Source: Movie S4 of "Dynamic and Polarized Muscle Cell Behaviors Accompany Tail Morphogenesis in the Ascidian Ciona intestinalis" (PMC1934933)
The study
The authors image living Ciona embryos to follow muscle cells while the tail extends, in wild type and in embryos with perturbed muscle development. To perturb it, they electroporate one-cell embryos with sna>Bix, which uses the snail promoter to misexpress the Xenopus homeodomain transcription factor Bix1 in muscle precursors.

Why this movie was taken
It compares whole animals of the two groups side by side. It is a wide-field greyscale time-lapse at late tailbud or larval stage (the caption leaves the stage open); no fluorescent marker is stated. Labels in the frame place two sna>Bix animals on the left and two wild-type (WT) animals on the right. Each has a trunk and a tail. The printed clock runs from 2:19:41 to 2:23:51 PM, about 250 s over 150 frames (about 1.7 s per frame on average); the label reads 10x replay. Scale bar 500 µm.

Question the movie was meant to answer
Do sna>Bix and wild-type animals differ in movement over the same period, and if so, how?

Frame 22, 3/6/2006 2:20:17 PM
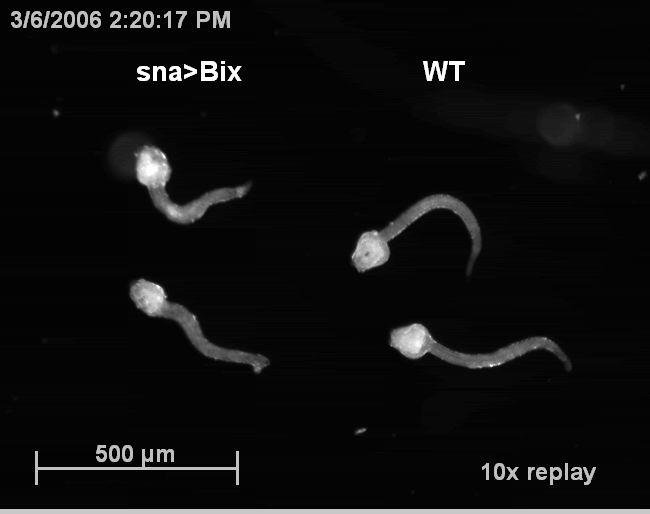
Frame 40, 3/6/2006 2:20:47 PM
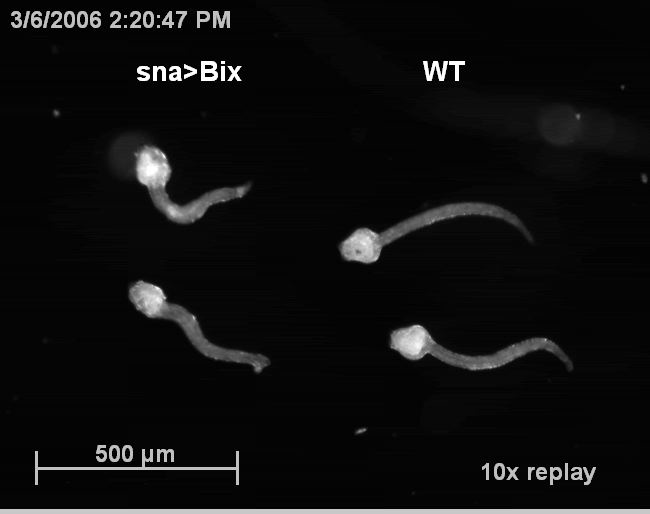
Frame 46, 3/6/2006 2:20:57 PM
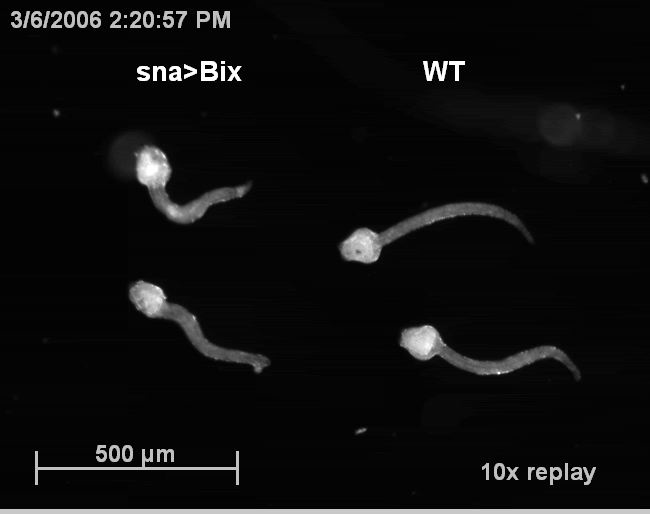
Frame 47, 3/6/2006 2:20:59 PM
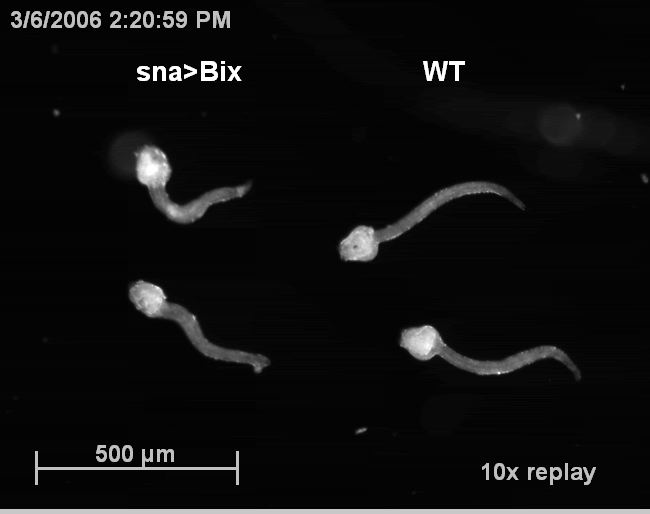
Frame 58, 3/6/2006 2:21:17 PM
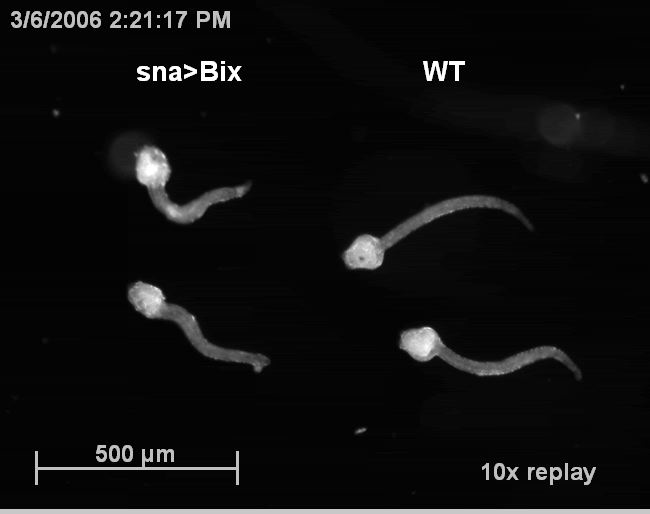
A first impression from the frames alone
Two series of bends, to opposite sides, drift through each other in phase instead of keeping a fixed order. Seen: sorted by direction, the openings fall at 2:20:20, 2:20:59, 2:21:30, 2:22:06, 2:22:48 and 2:23:28 (gaps 39, 31, 36, 42, 40 s). The deepenings fall at 2:20:17, 2:21:44, 2:22:21, 2:22:53 and 2:23:25 (gaps 87, 37, 32, 32 s). Relative to the nearest opening, the deepening comes about 3 s before, then 14 s after, 15 s after, 5 s after and 3 s before. The order therefore reverses twice. Inference: a reflex or recoil in which one bend triggers the other would keep a fixed order and delay, whereas two loosely coupled flank timers with slightly different periods would slide past each other like this. The 87 s gap is about two periods, so one deepening near 2:21:00 may have been hidden by the opening at 2:20:59, when both flanks would have fired almost together. Known from other work cited in the notes: left and right MN2 neurons fire about every 40 s, at first independently. Roll can mimic bend direction, and this is one animal with few events.

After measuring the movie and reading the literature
Left and right tail twitches lack fixed order
One wild-type sea-squirt embryo (1 of 2 filmed) twitches its tail towards each of two opposite sides about every 37 seconds, and which side goes first changes during the film; this fits the known pair of motor neurons that pace the two sides, but five pairs of twitches cannot show that the two timers are independent.

Late ascidian embryos twitch their tails before they can swim. The first reader proposed that the upper wild-type animal bends in two series, to opposite sides, whose timing slides.

What cannot be tested comes first: whether the two sides are independent, which flank contracts, and what any neuron does. There are five pairs, no label and 1.7 s sampling.

The events are real. All 11 listed bends stand out, while both sna>Bix neighbours keep their shape, and the clock is continuous. Measured against the quiet posture before each bout, 5 of 5 deepenings increase tail curvature (10-78 degrees) and 6 of 6 openings reduce it (8-31 degrees), against a resting SD of 1 degree. The reported lags (-3, +14, +15, +5, -3 s) are reproduced.

The order reversal survives removing several weak events, but depends on the openings at frames 24 and 136. Each comes within 3 s of a deepening. If these are rebounds, the remaining three close pairs are all opening-first.

The sliding claim is not supported. Fitted periods are 37.2 +- 0.8 s and 37.6 +- 1.7 s, the second assuming one unseen deepening, and the lag ends where it began. A single clock also fits: grouped into bouts, the events give gaps of 31-42 s, as regular as the openings alone. Simulations of both models often produce such reversals, and phases do not differ from random (p = 0.61). Roll contaminates at least the bouts at 112-115 and 136, where the new posture persists.

The two-series pattern is in 1 of 2 wild-type animals. The lower one has six events at 38-46 s, all turning the trunk the same way. S1 and S9 cannot test it.

The source paper uses the movie to show delayed contraction in sna>Bix embryos. Figure S4 prints the first twitch without timing or sides; S2, S3, S5 and S6 show no movement.

The biology has since been imaged directly. Left and right MN2 neurons fire at near-constant intervals, about 40 s in Phase II; each drives its own side; flicks are at first unilateral; the pair synchronises only from Phase V, around hatching (PMC9880257).

I conclude that the bends and lags are confirmed in one animal. Two unsynchronised side timers of equal period are the likeliest cause (about 0.5), one bout clock the main rival (about 0.3). Mechanism is inferred, unequal-period sliding is unsupported, and the phenomenon is already known.

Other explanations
1. One bout clock (about 37 s) with bends to both sides at variable lag (about 0.3). For: 6 bouts with CV 0.12; 3 of 5 deepenings lie within 5 s of an opening (about 1.3 expected by chance, p about 0.13, hand calculation); published flick frequencies of 4-10 Hz exceed this sampling. Against: 2 of 5 pairs are separated by 14-15 s of stillness.

2. Rebound or fixed-order reflex (about 0.1). For: if the openings at 24 and 136 are rebounds, the other 3 of 3 pairs are opening-first, at 14, 15 and 5 s; frame 24 decays within a few frames. Against: the three lags are unequal, opening 47 has no visible partner, and the curvature at 136 persists.

3. Roll or misassigned direction making the two series (about 0.1). For: the pigment spot shifts sideways in both kinds of bend. After 136 the tail appears shorter (about 163 to 154 px) and the new curvature stays (+19.7 deg), and after 112-115 too (+10.6 deg). Frames 66 (+7.8) and 74 (-9.6) are modest. Against: sign against rest is consistent in 11 of 11, though the groups were defined by bend direction; 24, 47 and 66 return to rest.

4. Splice, compression or stage drift (under 0.02): clock continuous, sna>Bix neighbours still.

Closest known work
PMC9880257 (opened at the relevant passages): simultaneous calcium imaging of MN2L and MN2R from St.22, with tail movement. Phase II intervals converge to about 40 s; III constant; IV rarely synchronised (R = 0.391); V onwards synchronised. By its text and legend, Figure 5B,C plots separate left and right flicks, unilateral before Phase V. Same: two side-specific series, about 40 s, loose relative timing. Different: here tail shape only, one unlabelled animal, flanks unassigned. Left as new: at most that the phase may wander and return within about 190 s in one freely lying embryo.
Akahoshi et al. 2021: not opened, known only as cited there.
PMC2822779: search hit only, on glycine and swimming.

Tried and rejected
First midline tracking cut off the tail above y = 130; replaced in a check. Trunk rotation as the separator of the two kinds was dropped for frames 24 and 136, where it is only the return to rest; curvature against rest is used instead. The upper-box peak at 122 was not counted (the lower animal flicks then); 58-59 and 129 show no displacement. The sna>Bix peak at 89-90 is a passing haze. Simulations and bout grouping do not separate one clock from two. Absolute roll could not be measured from one spot.

